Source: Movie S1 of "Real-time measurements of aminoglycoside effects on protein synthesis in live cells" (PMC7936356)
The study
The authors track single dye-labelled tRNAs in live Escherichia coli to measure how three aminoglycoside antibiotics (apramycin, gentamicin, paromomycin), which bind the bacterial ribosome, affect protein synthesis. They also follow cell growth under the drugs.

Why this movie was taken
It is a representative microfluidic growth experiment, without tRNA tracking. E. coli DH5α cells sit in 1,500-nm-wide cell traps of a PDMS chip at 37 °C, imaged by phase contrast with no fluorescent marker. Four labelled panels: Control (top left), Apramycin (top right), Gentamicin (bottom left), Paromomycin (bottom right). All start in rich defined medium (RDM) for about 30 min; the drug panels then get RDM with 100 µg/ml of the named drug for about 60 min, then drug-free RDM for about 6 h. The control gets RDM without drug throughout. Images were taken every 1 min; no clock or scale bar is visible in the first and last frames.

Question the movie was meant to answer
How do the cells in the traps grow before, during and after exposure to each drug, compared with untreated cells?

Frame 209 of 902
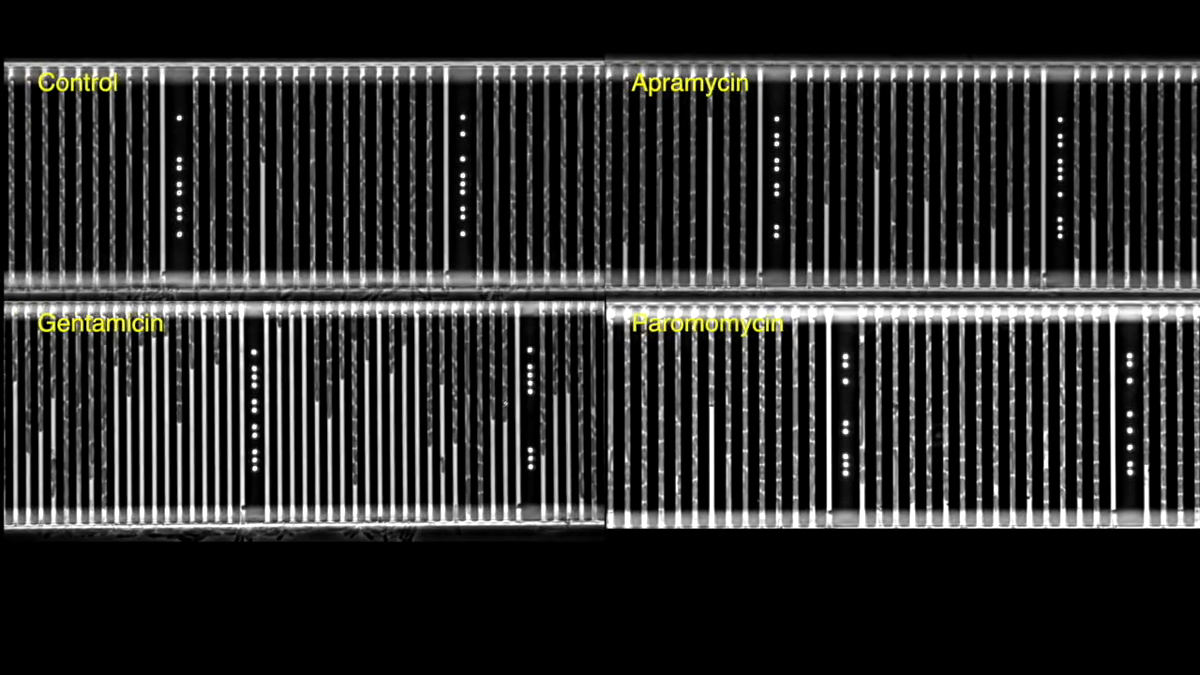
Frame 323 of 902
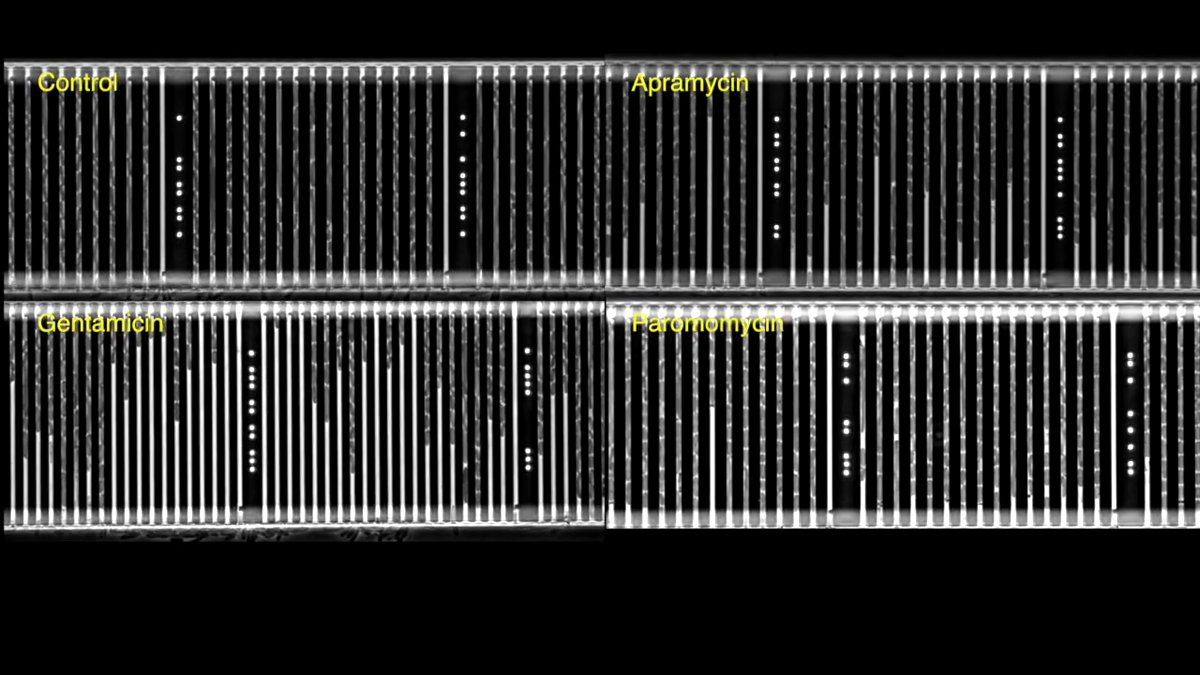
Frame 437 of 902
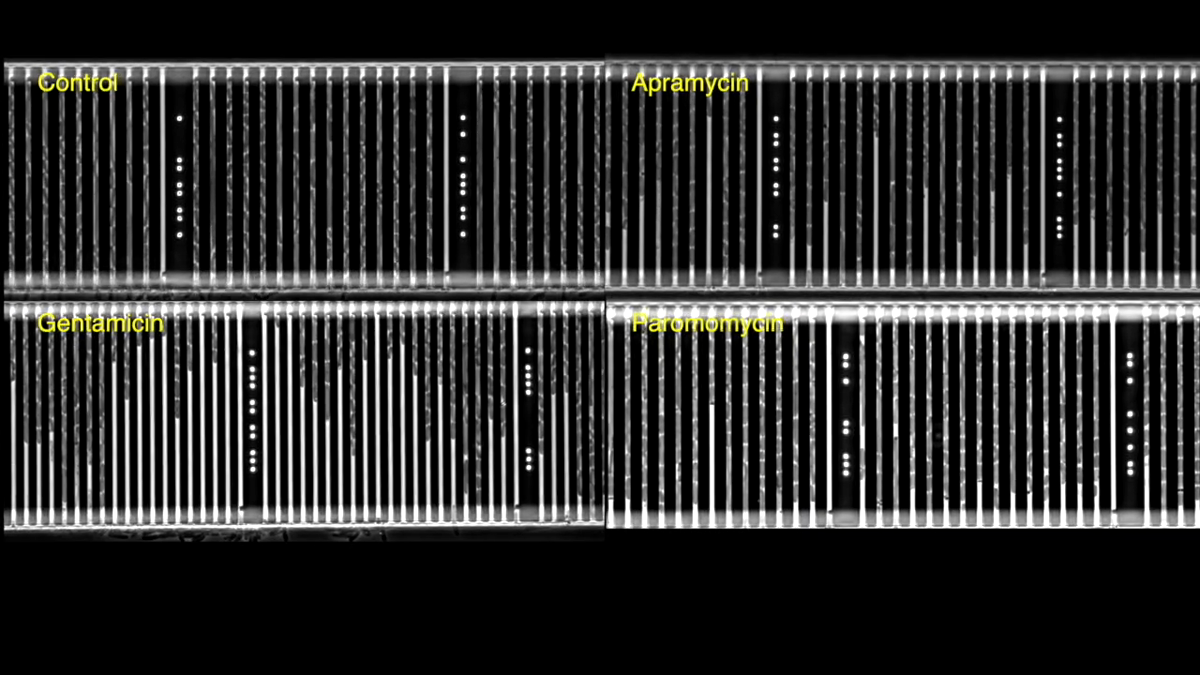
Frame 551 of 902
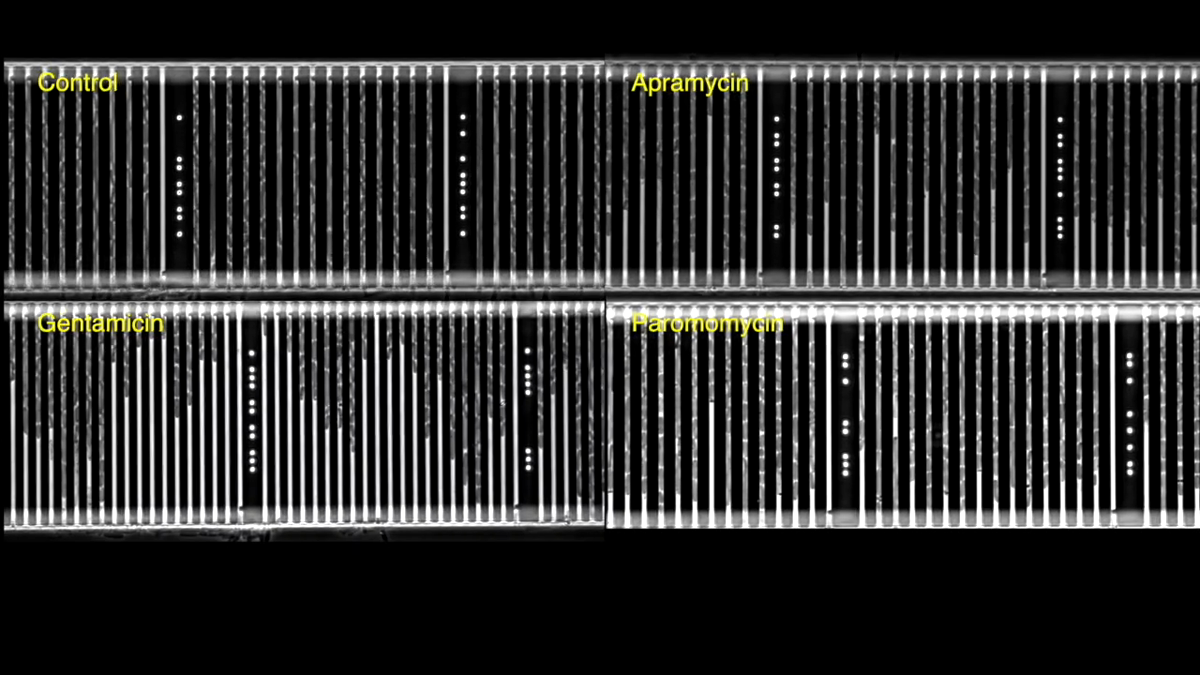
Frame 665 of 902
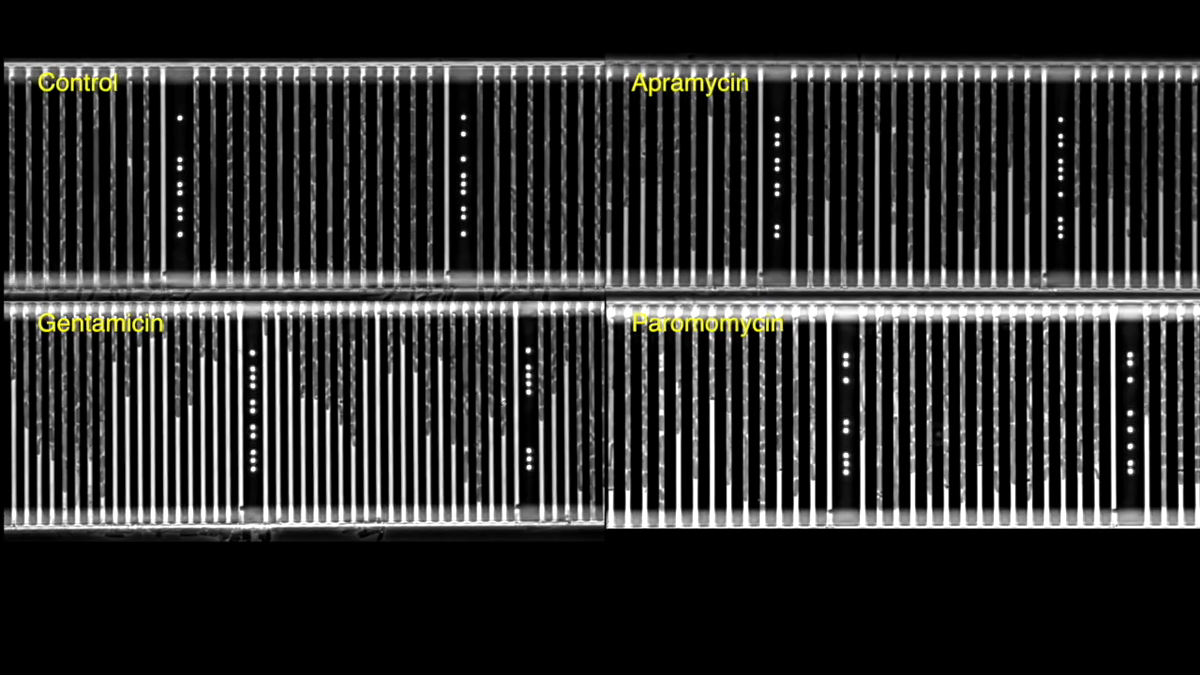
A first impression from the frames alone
Arrested chains contract slowly for hours after the drug is removed. Frames: boundaries in arrested columns draw together toward the closed end, by about 2–3% of column length per 114 frames in apramycin and paromomycin and typically about 1–3% in gentamicin. Neighbouring boundaries move together, so loss at the open end is not enough to explain it. Inference: rods may lose turgor or cytoplasm through leaky envelopes, consume their own mass, or be packed more tightly. If the inner ends of the traps leak medium, flow could steadily compress chains that no longer push back. A slow, shared shrinkage after translation arrest would be a useful readout of cell state that the growth assay does not otherwise give.

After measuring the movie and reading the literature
Drug-arrested bacteria slowly shorten and pale for hours
After an hour of aminoglycoside, columns of E. coli that have stopped growing shorten by about 1-3% per hour and turn slightly paler over the following drug-free hours (83 of 94 measured columns), although some slow columns in the untreated panel shorten too (7 of 17).

What cannot be tested here comes first: the movie has no permeability dye, no pressure change and no fixed cells, so the cause of the contraction stays open. One test that could be run went partly against me: some untreated slow columns shorten too.

The contraction itself is real. I registered each panel on its fixed dots (agreement 0.03 px) and made a space-time image of each trap. In all three drug panels boundaries drift toward the inner stop, generally faster the farther out they lie. Between neighbouring boundaries, with jumps excluded, column medians are -1.1, -0.8 and -1.7 %/h in apramycin, gentamicin and paromomycin; 83 of 94 columns are negative. It is uneven: 105 of 209 intervals lost over 5%, 85 stayed within 5%, 19 gained.

The rods shorten, not the gaps. Over three hours boundary bands did not narrow while bodies lost a median 4-10%.

The comparison with untreated cells is weaker than I first had it. Under one automatic rule, 7 of 17 slow control columns had negative strain, three of them well sampled at 1-2 %/h. The drug panels still differ as groups (83 of 94 negative under the same rule; p=0.02, 0.02, 0.0005). These control cells were not drug-arrested, and some have growing neighbours.

Drug-treated rods also pale: brightness rises in 81 of 94 drug columns against 9 of 17 control columns. Compaction at fixed mass should darken them, so loss of contents fits better. But rods of stable length pale about as often as shortening ones in apramycin and gentamicin, so paling does not mark the shortening rods.

Timing: motion reverses around the switch to drug-free medium, and in gentamicin already during drug. Shrinkage follows arrest; removal is not shown to trigger it.

My best reading is slow loss of contents and turgor from damaged cells, with flow holding the chain together (about 50%). Compression by flow or neighbours is the main rival (25%): this chip family has a stop that passes medium, and cells were seen arriving at the stop. Self-consumption is next (15%).

The paper counts growing and stopped channels; the passages, Fig. 1 and supplement pages I opened show no length change. Membrane damage with volume loss under aminoglycosides is published, but on a scale of minutes (PMC8055701); slow or stepwise shrinkage is known under silver (PMC6692348). What remains is the hours-long course after washout for these three drugs, in one movie: a modest new case of a known kind.

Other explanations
1. Flow or neighbours compress cells that no longer push back, as main cause: about 25%. For: this chip family has a stop that lets medium pass (same design here is inferred); cells arrive at the stop from outside (5); some untreated slow columns shorten (7/17). Against: 10/17 do not, and compression alone predicts no paling. As a helper it is likely.
2. Mass loss or self-consumption in intact non-growing cells: about 15%. Fits slow speed and general paling, including in rods of stable length; not separable.
3. Gap closure or overlap only: under 5%. Boundary bands do not narrow; relative rate is independent of length.
4. Drift, magnification, focus: under 3%. Dots fixed; neighbouring rods differ.
5. Shared pressure pulses: under 3%. Split-half column correlation 0.07-0.11, though 0.42 early in apramycin and 0.35 late in gentamicin.
6. Rod straightening: under 3%. Waviness changes little, and straightening would lengthen chains.

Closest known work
PMC8055701 (Wong 2021; passages opened), nearest. Same: aminoglycoside-treated E. coli (kanamycin in detail) lose turgor and volume through membrane damage, and condensed cells do not recover after 30 min drug and washout. Differs: condensation takes about 1 min with phase-light zones in about 30% of kanamycin cells. What is left as new is the gradual, hours-long course after washout for apramycin, gentamicin and paromomycin, in pressed chains.
PMC6692348 (silver; passages opened): about 31% of E. coli shrink, often stepwise. Same readout, other toxicant.
PMC12416834 (opened): stop-and-flow trap design; no shrinkage in the passages read.
PMC7406350 (search result only): aminoglycosides and membrane voltage.
PMC5576829 (Baltekin 2017): tried, not openly available.

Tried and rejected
The claim that untreated arrested rods keep their length was dropped: a hand-picked control set (2/7 negative) became 7/17 under an automatic rule. The first paling control included growing columns and was replaced by slow control columns. Phase-correlation registration failed; first flow script gave no output; its replacement failed on the control panel because no control column met the filter. First linking and first waviness test kept too few columns. No clear dependence on depth or on brightness change.

